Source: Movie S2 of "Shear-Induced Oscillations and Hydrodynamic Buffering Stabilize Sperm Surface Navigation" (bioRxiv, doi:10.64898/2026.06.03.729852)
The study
The authors put bovine sperm in a microfluidic chamber 197 µm high, drive fluid through it with a syringe pump, and track sperm near the flat wall at different flow strengths. They study rolling sperm, whose flagellum beats in three dimensions while the head rolls.

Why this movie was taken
It is the example for weak flow, one of three flow conditions shown in the movies (none, weak, high). The text's weak-flow example has a mean flow speed 1.3 times the mean swimming speed; that this movie has exactly this value is likely but not stated. Phase-contrast imaging, no fluorescent marker, single panel, viewed in the plane of the wall. Printed arrows show x to the right, z downward, and flow to the right. A yellow dot on one sperm head and a yellow line appear to be the tracked position and its path (not explained in the caption). Printed clock 0 to 6600 ms; scale bar 50 µm.

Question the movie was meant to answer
How does a sperm near the wall orient and move when a weak flow is applied?

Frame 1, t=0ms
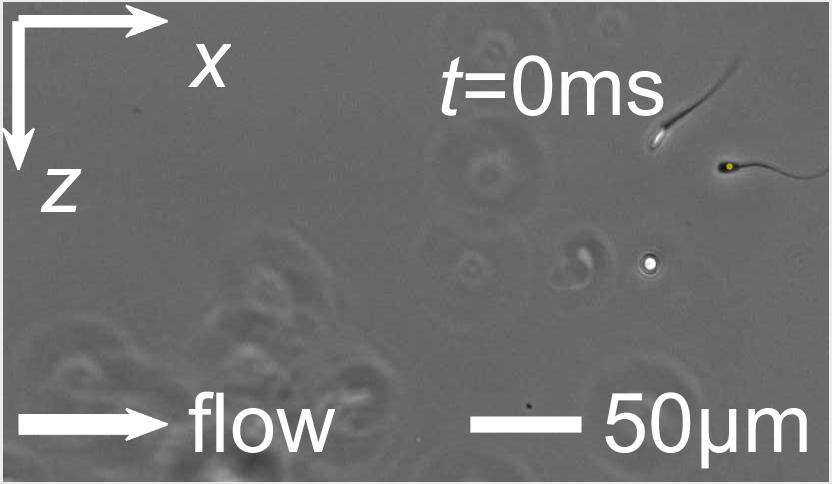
Each bovine sperm is a self-propelled cell: a flattened, paddle-shaped head carries the DNA, and dynein motors in the flagellum slide microtubules to send bending waves down the tail and push the head forward. In rolling sperm the beat is three-dimensional, so the head turns about its long axis as the cell advances. Sperm are known to gather near walls, where flow is slowest but shear is steepest. In other work, that shear sweeps the tail downstream while the head is held closer to the wall, turning the cell like a weather vane to face upstream (rheotaxis). The experiment asks whether weak flow does this here, and whether thrust then beats the drift.

At the start, the tracked sperm already faces almost directly upstream, with its head leading and its gently bent flagellum trailing downstream. Its neighbour also points partly upstream but lies oblique to the flow. The tracked head looks broad and dark and the neighbour's narrow and bright, probably because they differ in roll angle or height. Both are sharp enough to lie near the focused wall, whereas the blurred, ringed cells are at other depths. A single frame cannot show whether either cell is advancing, or whether flow caused its orientation.

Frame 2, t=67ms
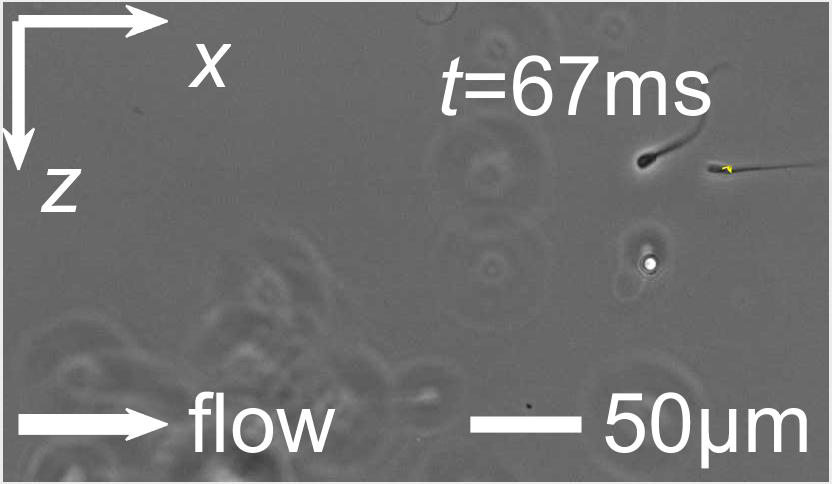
The tracked sperm is pushing upstream: its head moves about 4-5 µm against the flow in 67 ms while still facing nearly straight upstream. Near the wall its thrust therefore seems to beat the slowed fluid, though part of one step could be head wobble, as its kinked path suggests. Deeper in the chamber, what are probably the same out-of-focus sperm shift about 30 µm downstream, carried by faster flow, perhaps with their own swimming added.

Both focused heads change appearance: the tracked one goes from broad to narrower and fainter, the neighbour from narrow and bright to broad and dark. This favours rolling over a fixed height difference. The tracked flagellum looks nearly straight, perhaps because its bend now lies mostly out of the image plane.

The neighbour advances obliquely and its head swings toward upstream while its distal tail bends sharply. Shear could be turning it, but so could one beat; only a lasting turn would indicate rheotaxis.

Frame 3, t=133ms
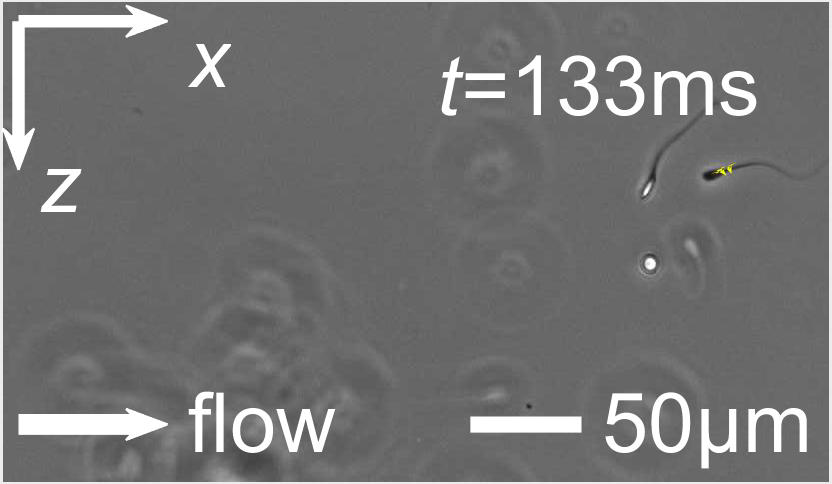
The tracked sperm still makes slow headway against the flow. Its head tip gains only about 2 µm upstream, less than in the last step, while swinging a few micrometres sideways and tilting off the flow axis. Its path is now a repeated zigzag, as expected when each flagellar beat rocks the head as well as pushing it. The head is broad and dark again and the tail visibly wavy, which fits continued rolling with a three-dimensional beat, though frames this sparse cannot give the rate.

The neighbour's earlier turn toward upstream did not last: it now points mostly across the flow, its head carried about 12 µm crosswise with almost no upstream gain. That turn was probably beat- or roll-related swinging rather than rheotaxis.

Two blurred sperm away from the focused wall move about 20 and 30 µm downstream. The faster one appears to lead with its head, so its swimming probably adds to the drift.

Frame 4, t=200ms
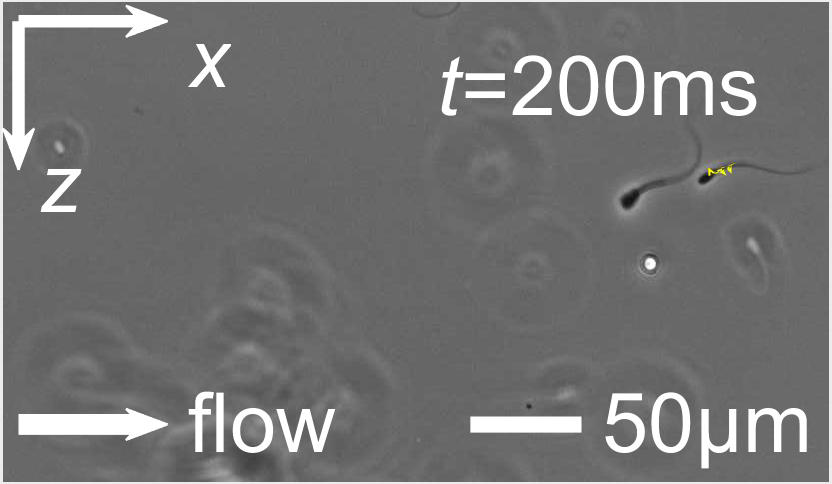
The neighbour's heading swings with its beat and roll: its head turns back toward upstream as it changes from narrow and bright to broad and dark, and the distal flagellum again bends sharply. This repeats the 67 ms pose after the crosswise one at 133 ms, supporting beat- or roll-linked swinging over a steady turn by shear. Its head gains about 10 µm upstream and 4 µm crosswise, so this cell too can advance against the near-wall flow, although the head's swing inflates that gain.

The tracked sperm advances another 2 µm or so upstream and tilts further off the flow axis. Its tail still trails downstream, so the zigzag is superimposed on a mostly upstream orientation.

Of the two drifting blurred sperm, one lies mostly crosswise yet is carried about 27 µm downstream, nearly broadside. Thrust along its body could not do that, so flow must dominate at its height. Other defocused cells barely move; they may be stuck or near the opposite wall.

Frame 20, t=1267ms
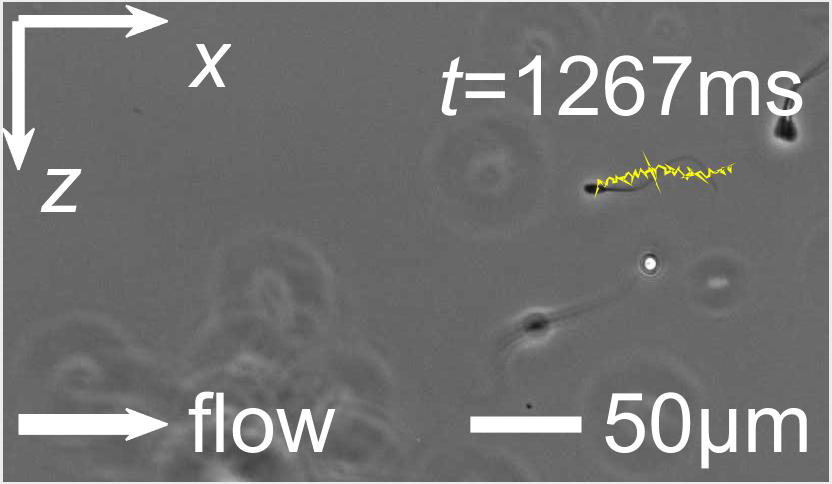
The tracked sperm holds its upstream orientation and makes sustained headway. Over about 1.07 s and many beats, its head advances roughly 50 µm against the flow but shifts only about 5 µm crosswise, while the flagellum still trails downstream. Net progress is therefore near 50 µm/s, which beat-linked wobble cannot explain. This lasting alignment fits rheotaxis, but the cell already faced upstream at the start, so shear may be holding it there rather than having turned it. The path's fine zigzag shows that rocking continues.

The neighbour swims out of view by about 1000 ms without turning upstream. Its head keeps swinging between oblique and crosswise, but these swings average into roughly 120 µm of crosswise travel and only about 20 µm of upstream gain in 0.73 s. A focused newcomer, in view since 933 ms, also swims mostly crosswise. Its tail now leans downstream, which could be early shear-driven turning or just a beat swing.

Away from the focused wall, a blurred sperm aligned with the flow is carried downstream at roughly 450 µm/s. Another is carried at about 310 µm/s and slows to about 270 µm/s as its head sharpens, as expected if it is moving into slower fluid near the wall.

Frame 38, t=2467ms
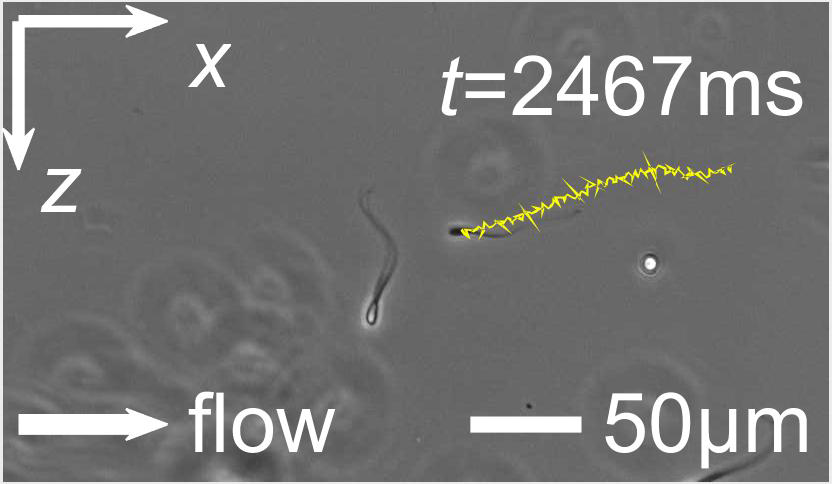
The tracked sperm keeps beating the near-wall flow, but now along an oblique course. Over 1.2 s its head gains about 60 µm upstream and 20 µm crosswise. Its upstream speed stays near 50 µm/s while its course bends to roughly 15-20° off upstream, and its tail still trails downstream. Weak shear therefore seems to keep the cell broadly upstream-facing without fixing its course. The sideways component could come from the chirality of the beat, which in other work opposes the shear torque and gives a diagonal upstream course (PMC4031982), or from an asymmetric beat.

The newcomer stays mostly crosswise until it leaves at about 2400 ms: in its last 1.0 s it travels about 130 µm crosswise and 35 µm upstream. Most of the upstream gain comes late, which could be a slow shear-driven turn that it left too early to complete. The sharpening drifter slows further, to about 160 µm/s, and is carried out of view downstream.

A third focused sperm, in view since about 1600 ms, also points and swims crosswise, covering about 30 µm in the last 200 ms while slipping about 10 µm downstream. Its head alternates between solid and outlined, consistent with rolling. Alignment is therefore weak or slow in some near-wall cells.

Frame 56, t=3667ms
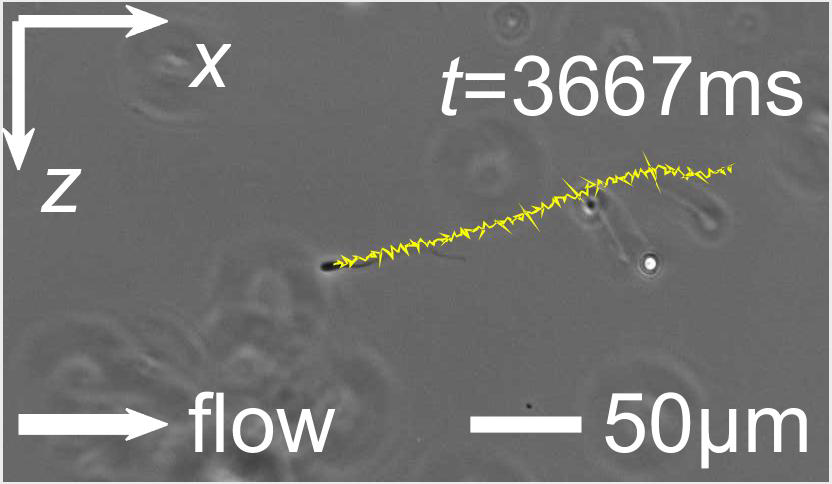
The tracked sperm keeps its oblique upstream course. Over 1.2 s its head gains about 58 µm against the flow and 15 µm crosswise, so its upstream speed stays near 50 µm/s and its course about 15° off upstream. The earlier bend has not tightened, and the tail still trails downstream. Sperm near walls often curve or circle without flow, so shear may be balancing a turning bias from the beat, though this movie cannot test that. The short, regular teeth of the newest path show that beat-linked rocking continues.

The crosswise swimmer leaves the view at about 3000 ms still crosswise. In its last 1.0 s in view it covers roughly 165 µm crosswise while slipping about 65 µm downstream, so it did not align in the 1.3 s it was near the wall here.

Away from the focused wall, a blurred sperm is carried head-first downstream at a steady 350 µm/s or so. Another slows from about 500 to 250 µm/s over 200 ms as it curls, swings from crosswise toward oblique with its tail on the downstream side, and its head sharpens. It is probably nearing the wall, where the fluid is slower, but its own swimming could contribute.

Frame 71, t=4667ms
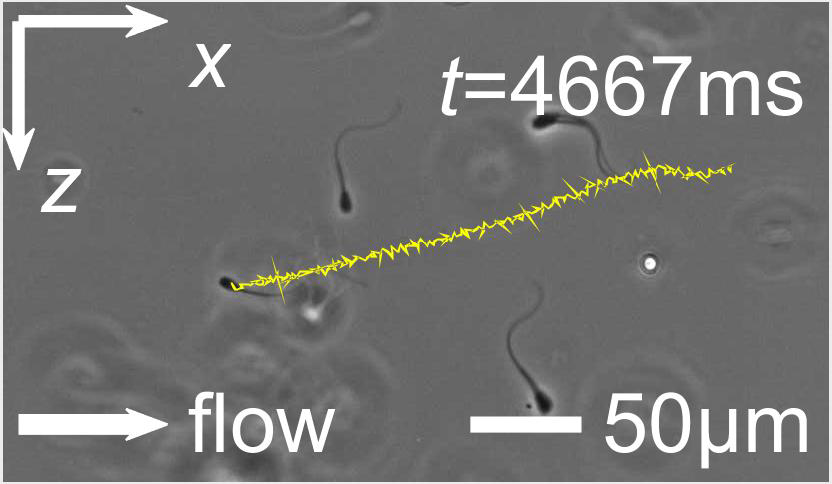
A sperm arriving from faster fluid settles near the wall and turns upstream. The blurred drifter that was slowing at 3667 ms nearly stops by 3800 ms; by 3867 ms its head points upstream with its tail downstream, and it comes into focus and then advances against the flow. From about 4070 ms it gains roughly 80 µm/s upstream while drifting sideways opposite to the tracked cell. This sequence is what shear on a wall-held head should produce, although contact with the wall or its own beat could also have turned it. Two flagella trail from its head region, so it is probably two attached sperm, or one with a double tail, and may not stand for a normal cell.

The tracked sperm advances about 45 µm against the flow and 7-10 µm crosswise in 1.0 s, so its course straightens slightly to roughly 10° off upstream. A blurred sperm passes beside it at about 370 µm/s downstream without evident deflection, so the two probably occupy different fluid layers.

Two other focused sperm swim mainly crosswise. One slips downstream at nearly 90 µm/s throughout its 0.8 s in view. The other slips little and briefly swings its head upstream, then back, as expected from beating. Weak shear does not quickly align every cell, and differences in height could explain the spread.

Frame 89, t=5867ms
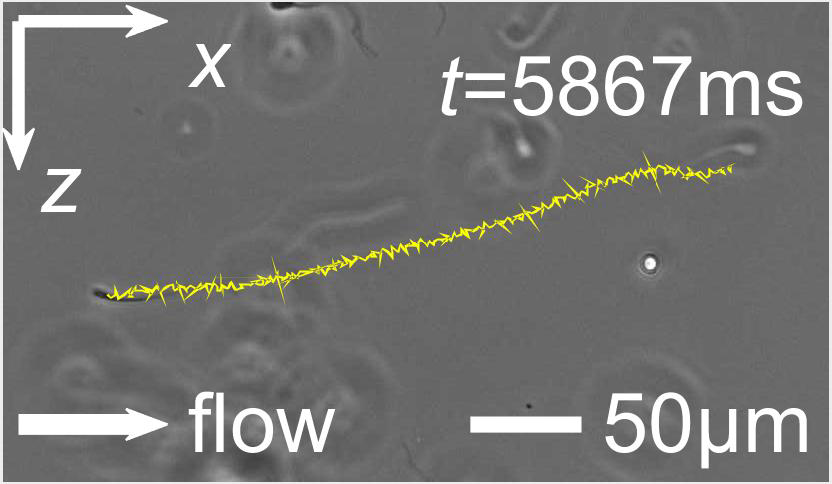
The tracked sperm turns its course back toward upstream while keeping its speed. Over 1.2 s its head gains about 57 µm against the flow but only 4-5 µm crosswise, so it still makes nearly 50 µm/s, now only about 5° off upstream, with its tail trailing downstream. The return fits a shear torque that corrects deviations, though a changing beat asymmetry could do the same.

The two-tailed swimmer that turned upstream near 3867 ms stays upstream-facing until its head leaves the view at about 5867 ms, so its turn has lasted some 2 s. It advances at nearly 100 µm/s, about twice as fast as the tracked cell, perhaps because two flagella drive it. Its head region alternates between dark and bright, consistent with rolling, and it drifts about 50 µm sideways opposite to the tracked cell, so sideways drift has no single direction here.

The slower-slipping crosswise sperm crosses the tracked path and leaves at about 5700 ms still crosswise. Its head swings upstream several times and back each time, so those swings are beat-linked and not the start of alignment.

Away from the focused wall, blurred sperm are carried downstream at roughly 370-530 µm/s. The fastest swings from facing downstream to mostly crosswise without slowing, so flow must dominate its motion.

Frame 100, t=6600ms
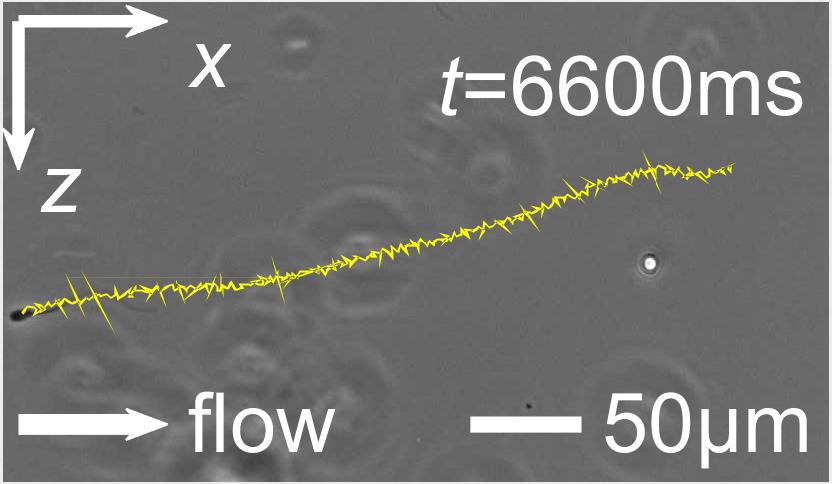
The tracked sperm reaches the upstream edge of the view still beating the flow. In the last 0.73 s its head gains about 38 µm upstream and 8-11 µm crosswise, so it keeps making about 50 µm/s, with its tail downstream. Its course bends again to roughly 12-16° off upstream. Weak shear seems to hold this cell within a loose upstream range while the beat lets its course wander, always to the same side. Its head still rocks and broadens as expected from rolling. One streak about 90 µm long on its drawn path is far too long for a head swing and must be a tracking jump.

Blurred sperm move downstream at about 450 µm/s, and one at about 600 µm/s, as expected in the faster fluid away from walls. A strongly defocused cell behaves differently: it first travels mostly crosswise while slipping downstream, then between about 6470 and 6600 ms moves roughly 15 µm upstream. It may be swimming in slow fluid near the opposite wall and turning against the flow there, but so short a reversal could also be a head swing.

Over 6.6 s the tracked sperm has gained roughly 320 µm upstream, but since it faced that way from the start, flow is not shown to have turned it.

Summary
Bovine sperm swim by dynein-driven flagellar bending. In rolling cells the beat is three-dimensional, so the head rocks and turns as it advances. Flow slows toward a wall while its shear steepens, and in other work the tail reaches faster fluid than the head, which turns the cell upstream (PMC4031982).

The tracked sperm already faced upstream at 0 ms, tail trailing downstream. It kept that broad orientation to 6600 ms, gaining about 320 µm against the flow and 65 µm crosswise, or nearly 50 µm/s upstream. Its course wandered: near-straight for most of the first second, 15-20° oblique by 2467 ms, about 5° by 5867 ms, then 12-16° off upstream. Zigzags and changing head contrast fit continued rocking and rolling.

A second swimmer drifted in out of focus, slowed from about 500 µm/s, faced upstream by 3867 ms and then swam upstream at roughly 80-100 µm/s until it left near 5867 ms. It has two flagella, so it is probably an attached pair. Five other focused sperm kept mainly crosswise courses until they left; two gained some ground upstream and three slipped downstream. Blurred sperm away from the focused wall mostly went downstream at roughly 250-600 µm/s.

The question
The movie answers this partly. A near-wall sperm in weak flow can face upstream, tail downstream, and make steady headway with a modest sideways drift (tracked cell, 0-6600 ms). A lasting turn to upstream on arrival near the wall is seen once, between about 3530 and 3870 ms, in the two-tailed swimmer. Not every cell aligns: the neighbour (0-1000 ms) and the crosswise swimmers at 1267, 2467 and 4667 ms do not turn upstream in the 0.8-1.6 s each is in view.

The movie does not prove that flow caused the alignment, because it has no no-flow period. In the study's no-flow movie, one tracked sperm swims at about 150 µm/s and turns through nearly 150° in about 5.5 s, whereas this cell stays within about 20° of upstream. That contrast supports rheotaxis, but it compares one cell with one cell; many tracks across flow strengths are needed.

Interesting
1. All five crosswise swimmers head toward +z, the side to which the tracked cell drifts. The no-flow cell curves in the sense that would carry an upstream-facing cell to that side, and tracked cells in the high-flow movie also drift to +z. A chiral turning bias balanced by shear could explain this, with cells settling at different angles. Confidence is moderate for the pattern, low for the cause: the two-tailed swimmer drifted the other way, and sideways motion of bull sperm was weak in other work (PMC4031982). Test: reverse the flow, image the opposite wall, and measure roll direction.

2. Crosswise swimmers differ in streamwise motion: two gain about 30-40 µm/s upstream, three slip at roughly 15-90 µm/s downstream. They may swim at different heights and so feel different flow, though heading and thrust also matter. The difference is clear, its cause uncertain. Test: three-dimensional tracking with flow-tracer beads.

3. The two-tailed swimmer goes upstream about twice as fast as the tracked sperm. Two flagella may give more thrust, or its height may differ. Confidence is high for the two tails, low for the cause. Test: compare attached pairs and single cells with and without flow, using high-speed imaging because 67 ms frames cannot resolve the beat.

